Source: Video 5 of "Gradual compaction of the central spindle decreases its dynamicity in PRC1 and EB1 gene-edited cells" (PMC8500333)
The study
The authors used CRISPR/Cas9 to tag proteins at their own genes in human hTERT-RPE1 cells, and used live imaging to examine how spindle proteins are distributed and how they bind and unbind during mitosis.

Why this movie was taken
It is a fluorescence recovery after photobleaching (FRAP) experiment. Green is mGFP-PRC1, expressed from its endogenous locus; PRC1 crosslinks antiparallel microtubules. Cells were synchronised with thymidine and released; no other treatment is stated. A small circular spot (about 0.6 µm radius) was bleached with a 488 nm laser. Five panels, left to right, show cells labelled metaphase, early anaphase, mid anaphase, late anaphase and telophase. Arrowheads mark the bleached region; they are white in the first frame and yellow in the last, and the colour change is not explained. Spinning disk confocal, 63× objective, three planes 0.5 µm apart, one frame every 2 s; the clock (min:s) runs from 00:00 to 00:56. Scale bar 10 µm.

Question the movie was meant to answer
After bleaching, does PRC1 fluorescence return to the spot, how quickly and how fully, and does this differ between the stages?

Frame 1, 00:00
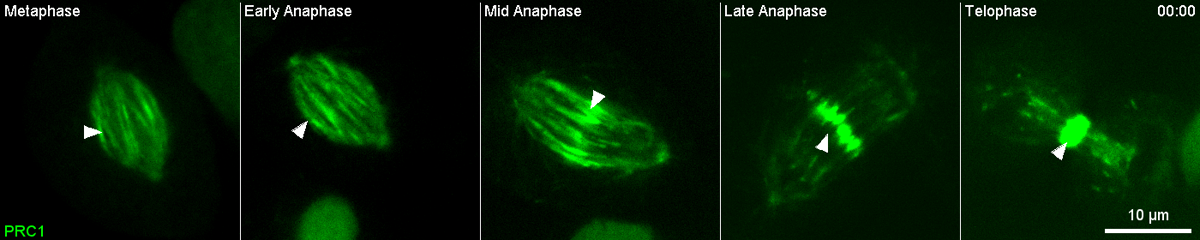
PRC1 is a dimer that bridges neighbouring microtubules, strongly preferring those of opposite polarity, so it marks where the two half-spindles overlap. From other work, CDK1 phosphorylation restrains PRC1 before anaphase; as CDK1 activity falls, PRC1 and its partner KIF4A build the central spindle, which keeps the separating poles mechanically linked and helps position cytokinesis.

The five cells sample that progression. In metaphase and early anaphase, PRC1 lies along streaks running pole to pole through the spindle body, probably including bridging fibres, the antiparallel bundles that link sister kinetochore fibres. By mid anaphase the spindle is longer and some bundles are brighter near their middles. In late anaphase PRC1 is concentrated in a row of short, intense blocks across the midzone, and in telophase these have been gathered into one compact mass, presumably as the furrow closed; weaker signal remains on microtubules toward the poles. Neighbouring interphase cells hold PRC1 in their nuclei.

Bleaching will ask whether bound PRC1 exchanges with unbleached molecules, and whether exchange slows as overlaps mature. The marked early anaphase bundle is still bright, and no clear bleached hole shows elsewhere, so this frame probably precedes the bleach. Abundance alone does not reveal how tightly PRC1 is held.

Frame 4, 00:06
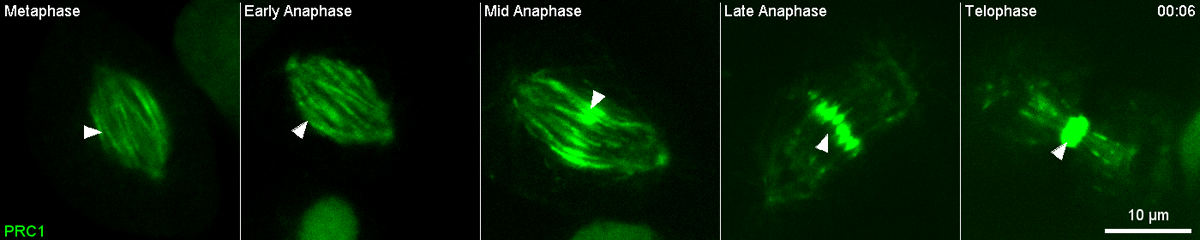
No bleach has taken effect yet: PRC1 still fills the marked site in all five cells, so these six seconds serve as the baseline against which any loss and return will be judged.

The early anaphase spindle is the most restless. Its brightest PRC1 bundle, just inside the marked flank, becomes broader and fainter while a thinner bundle nearer the spindle's middle sharpens, yet the poles stay about the same distance apart. Bundles are probably shifting sideways or through the few imaged planes; PRC1 moving between bundles could contribute, but these frames cannot separate the two. Recovery at a small spot here will therefore include some signal change from bundle movement.

The late anaphase row and the telophase mass keep their shape and position, as expected of densely crosslinked overlaps. That steadiness describes the scaffold, though: individual PRC1 molecules could be exchanging within it unseen, and near-saturated display could hide modest intensity changes.

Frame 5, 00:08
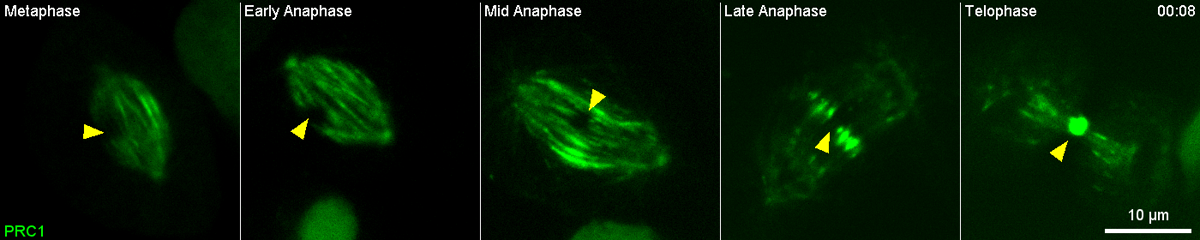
The bleach pulse has now struck all five cells, leaving PRC1 dark at each marked site while the protein itself presumably still crosslinks the same microtubules. The centre of every spot loses about 85% of its signal, so the five recoveries start from similar depths. In mid anaphase the bright overlap becomes a gap, but its bundles continue on either side, which argues that fluorescence was lost rather than the bundles broken. The late anaphase row is split into two bright groups, and the telophase mass loses its marked side, leaving a smaller, still intense remnant.

In metaphase and early anaphase the loss is as deep at the mark but reaches farther along and across the spindle: 3 to 4 µm from the spot, PRC1 signal falls by about 30% and 20%, against roughly 5 to 12% in the three later cells. Bleached PRC1 probably mixed through these two spindles during the pulse, though stray bleaching light may add to it.

Freely diffusing PRC1 should refill so small a spot almost at once, so the dark sites suggest that much of the local pool is microtubule-bound and has not been replaced yet. This is the starting point for recovery; rates cannot be compared yet.

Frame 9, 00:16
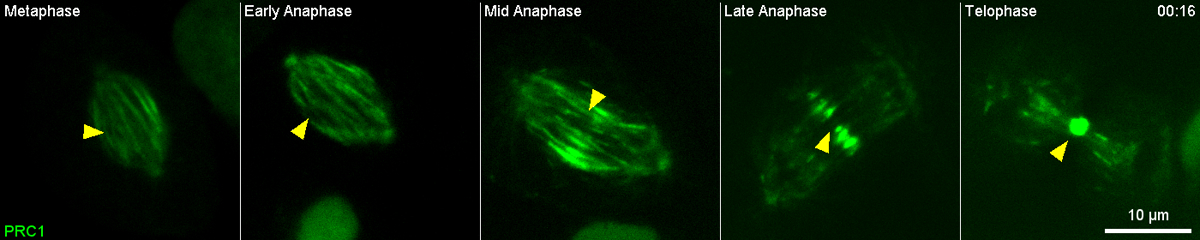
PRC1 is already being replaced in metaphase, more slowly in the two anaphase spindles beside it, and hardly at all in the mature overlaps. In metaphase the notch in the marked flank starts filling within 2 to 4 s, and by 00:16 a faint continuous fibre runs through it, with about 40% of the lost signal back. Bleached PRC1 is probably unbinding and being replaced by fluorescent molecules from the cytoplasm, with some perhaps sliding along the microtubules. The metaphase spindle more than 3 µm from the mark loses about a fifth of its signal meanwhile, against about 5% in the neighbouring interphase nucleus. That is more than imaging bleaching explains, and fits one exchanging pool shared by the whole spindle, although bundle movement could contribute.

Early anaphase lags: the hole grows shallower, but only about a quarter of the lost signal has returned and the bundles there remain faint. Mid anaphase regains about a fifth, still far weaker than the overlap before the bleach.

The late anaphase gap stays dark between two intense groups, and the telophase mass does not regain its lost side. Abundant PRC1 right beside these sites does not spread in, suggesting it is held firmly, probably through stronger crosslinking once CDK1 activity falls.

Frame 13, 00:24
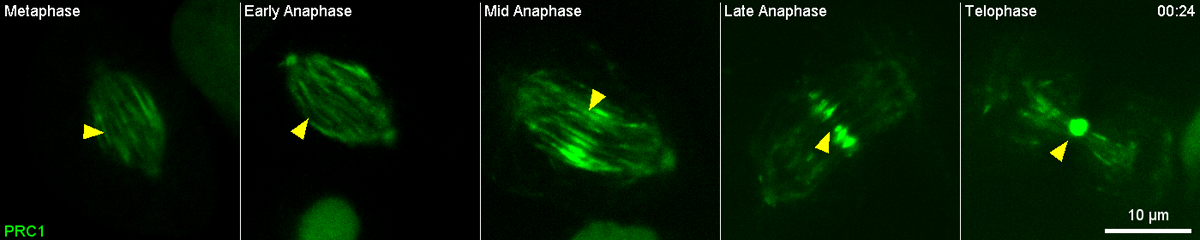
The mid anaphase spindle is remodelling while its recovery is being measured: PRC1 is becoming concentrated in the midzone. On the flank opposite the bleach, the long bright bundles lose signal at one poleward end and draw in to shorter, intense segments, from about 4.0 to 3.5 µm, while neighbouring bundles resolve into short parallel bars. One pole also moves slightly outward. This fits anaphase B, in which antiparallel microtubules slide apart and overlaps shorten; PRC1 is probably unbinding from poleward microtubules and being retained at overlaps, perhaps with KIF4A's help. The marked overlap refills at the same time: about a third of its lost signal is back, up from a fifth at 00:16, so its recovery probably mixes exchange with this redistribution.

In metaphase the marked flank gains only a little while the rest of the spindle fades, which brings it close to the share of spindle signal it held before the bleach. Early anaphase stalls at about a quarter of its lost signal, with faint fibres through the mark, as its poles move slightly apart. The late anaphase gap and the telophase mass's missing side remain almost unfilled some 16 s after bleaching, strengthening the case for long-lived PRC1 binding there.

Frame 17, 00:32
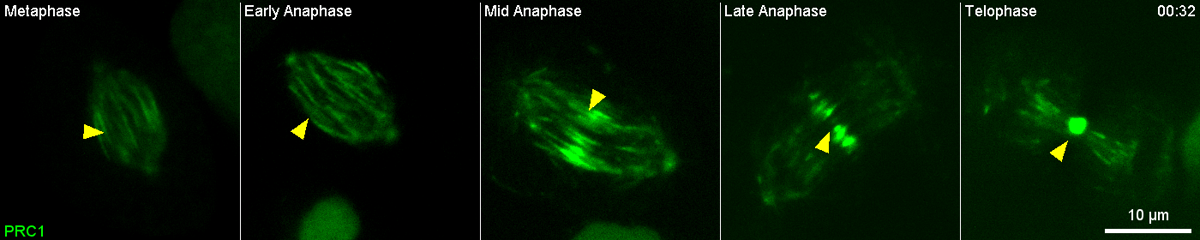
PRC1 on the early anaphase spindle is now resolving into thinner, more separate bundles. The diffuse signal between fibres drops, several long streaks sharpen, and the bright bundle on the unbleached flank splits into two fine strands, while the poles barely move apart. Bundles are probably shifting or separating as PRC1 redistributes among them, though movement through the imaged planes could look similar. On the bleached flank, a streak sharpens on the side that was faint at 00:24, leading toward the marked site, and more than a third of the lost signal is now back. This gain could reflect late exchange or bundle movement.

In metaphase, the bright bundle opposite the bleach fades further while a streak sharpens along the marked flank, leaving the two flanks more alike, as a shared exchanging pool would predict, although imaging bleaching contributes.

Mid anaphase keeps its concentrated overlaps, and the marked one is rejoining them: it has regained about half of the signal it lost. About 24 s after bleaching, the late anaphase gap is only slightly less dark and the lost telophase side remains unfilled, so any exchange there must be much slower than in metaphase.

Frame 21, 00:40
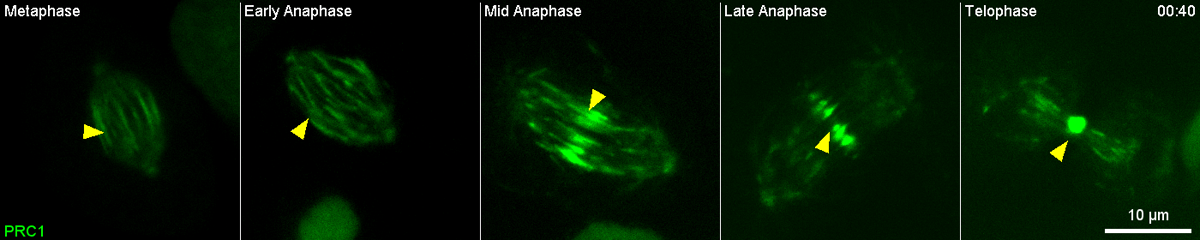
The mid anaphase spindle keeps gathering PRC1 into its midzone, and the bleached overlap now takes part fully. Beside the marked site, a thin segment thickens and brightens over these 8 s into a broad, intense block, bringing back about three quarters of the signal lost. On the opposite flank, the unbleached overlap tightens into distinct blocks while its trailing signal toward one pole weakens. Because PRC1 is building up along the whole midzone, the gain at the mark probably combines exchange with fluorescent PRC1 arriving from the cytoplasm or neighbouring microtubules to enlarge the overlap. Recovery here is slower than in metaphase but far from stalled.

Early anaphase also keeps gaining at its mark while the rest of that spindle fades, and almost half of its lost signal has returned; bundles moving into the spot may supply part of it. Metaphase shows no further rise.

Some 32 s after bleaching, the late anaphase gap is still dark between its intense groups, although the whole row is shortening and its groups are moving closer. The telophase mass has not regained its lost side, so PRC1 there hardly exchanges on this timescale.

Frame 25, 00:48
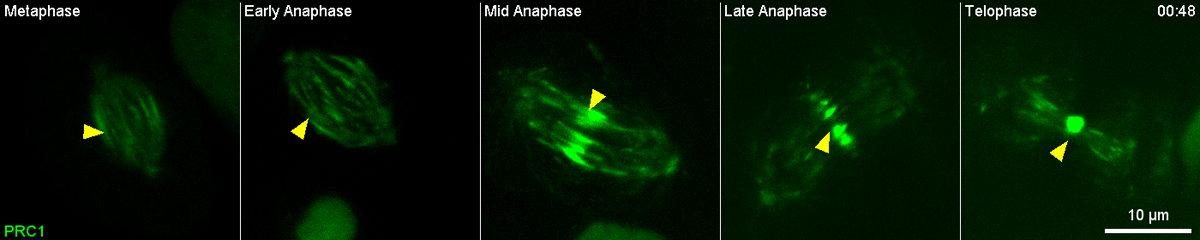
The mid anaphase spindle continues to concentrate PRC1 in its midzone, now gradually and without a sudden step. At the bleached site, the bright core of the overlap fills out into a broader, more even block, and an unbleached overlap deeper in the spindle also brightens. A bright PRC1 patch on a bundle toward one pole meanwhile fades. PRC1 is probably leaving poleward microtubules and binding or being retained where antiparallel microtubules still overlap, so the spindle is starting to resemble the row of blocks in late anaphase. The marked gain still mixes exchange with this build-up, and cannot be read as exchange alone.

Metaphase and early anaphase fibres shift slightly, with no clear further gain at their marks. The late anaphase row is drawing together: one end retreats inward, shortening the bright row from about 6.5 µm just after the bleach to 5.8 µm, and the blocks flanking the gap tighten and sharpen. About 40 s after bleaching the gap is still much darker than its neighbours, and part of its small gain probably comes from this compaction. The telophase mass stays compact without regaining its lost side, extending the evidence that most PRC1 in mature overlaps outlasts this recording's timescale.

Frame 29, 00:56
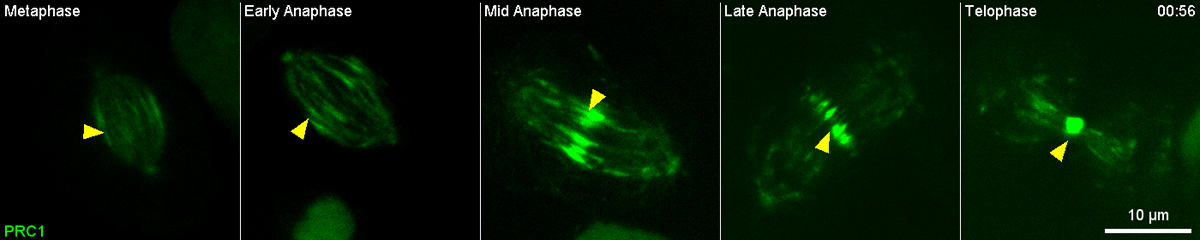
PRC1 in mid anaphase keeps sorting into discrete midzone overlaps: opposite the bleach, the deeper overlap brightens and narrows into a block separated from its neighbours by clearer dark spaces. The marked block holds its brightness with little further gain, so its recovery has slowed, although saturated display could hide a small rise.

The early anaphase spindle lengthens by about 0.6 µm, to roughly 16.6 µm, so it too is in anaphase B. A streak on its marked flank sharpens and brightens from about 00:52, from late exchange or a bundle shifting into the imaged planes, and about 55% of the lost signal is now back. The metaphase mark dims as the streak through it thins, probably because that bundle moves.

Some 48 s after bleaching, the late anaphase gap persists, a little brighter and narrower as the row shortens, and the telophase mass has not regained its lost side. In these five cells, then, PRC1 returns within seconds in metaphase, over tens of seconds in early and mid anaphase, and barely in mature overlaps. Tighter binding as CDK1 activity falls is a likely cause, and crowding in dense overlaps another, both untested here; stable crosslinks would help hold the separating half-spindles together through cytokinesis.

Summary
PRC1 crosslinks antiparallel microtubules and changes from a spread-out spindle component into a concentrated midzone scaffold as mitosis proceeds. At 00:00 the five cells show this sequence: streaks through the metaphase and early anaphase spindles, brighter overlaps in mid anaphase, a row of blocks in late anaphase and one compact mass in telophase. By 00:08 the bleach has removed about 85% of the signal at every spot centre, and metaphase and early anaphase also dim well beyond the spot. Metaphase regains signal within seconds; early and mid anaphase take tens of seconds, while both spindles lengthen and mid anaphase gathers PRC1 into midzone blocks, including the bleached one. Early anaphase lengthens by about 1.6 µm in 56 s, near the 2.4 µm/min known for RPE-1 cells [PMC8098747]. The late anaphase row shortens, but its gap and the lost side of the telophase mass persist to the end. Tighter binding as CDK1 activity falls probably explains the change, and crowding may add to it: PRC1 in overlaps reconstituted with KIF4A also shows no detectable recovery [PMC6616649]. This movie tests neither.

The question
The movie answers partly. Metaphase is fastest: about 40% of its lost signal is back by 00:16, and half returns within about 5 to 13 s if the fading of the spindle or of a neighbouring nucleus is allowed for. By 00:24 its mark holds nearly its former share of the fading spindle. Early and mid anaphase cannot be ranked here: each takes roughly 15 to 26 s to half recovery, with bundle movement blurring the first and midzone build-up inflating the second. By 00:56 early anaphase has regained about 55% and mid anaphase about 80% of the lost signal, without correction. The late anaphase spot centre regains about a fifth, partly because the row shortens, and telophase about 5%. True half-times and mobile fractions need many cells; one cell per stage is shown, and the brightest overlaps are saturated.

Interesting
1. The mid anaphase overlap opposite the bleach shortens from about 4.7 to 2.4 µm (00:08 to 00:48) as poleward signal fades. PRC1 may be released from poleward microtubules and retained at overlaps, or carried there. The concentration is clear, the route uncertain. Photoactivating poleward PRC1, with and without KIF4A, would distinguish these.

2. The telophase mass does not refill from its own bright side (00:08 to 00:56), suggesting PRC1 barely mixes within it, like a crosslinked solid rather than a fluid. In the study's KIF4A movie, the telophase signal comes back substantially within about 20 s, so the structure is open to exchange. I am moderately sure; few fluorescent PRC1 molecules may remain. Half-bleaching, with unsaturated profiles over several minutes, would test it.

3. Metaphase fades beyond the bleached flank faster than imaging bleaching predicts: the spindle more than 3 µm from the mark loses about half its signal from 00:08 to 00:56, against about a quarter in the neighbouring nucleus, and the gap opens in the first 8 s. One shared, rapidly exchanging pool fits best; bundle movement could contribute, and confidence is moderate. Repeatedly bleaching one flank or the cytoplasm, against unbleached controls imaged identically, would test it.

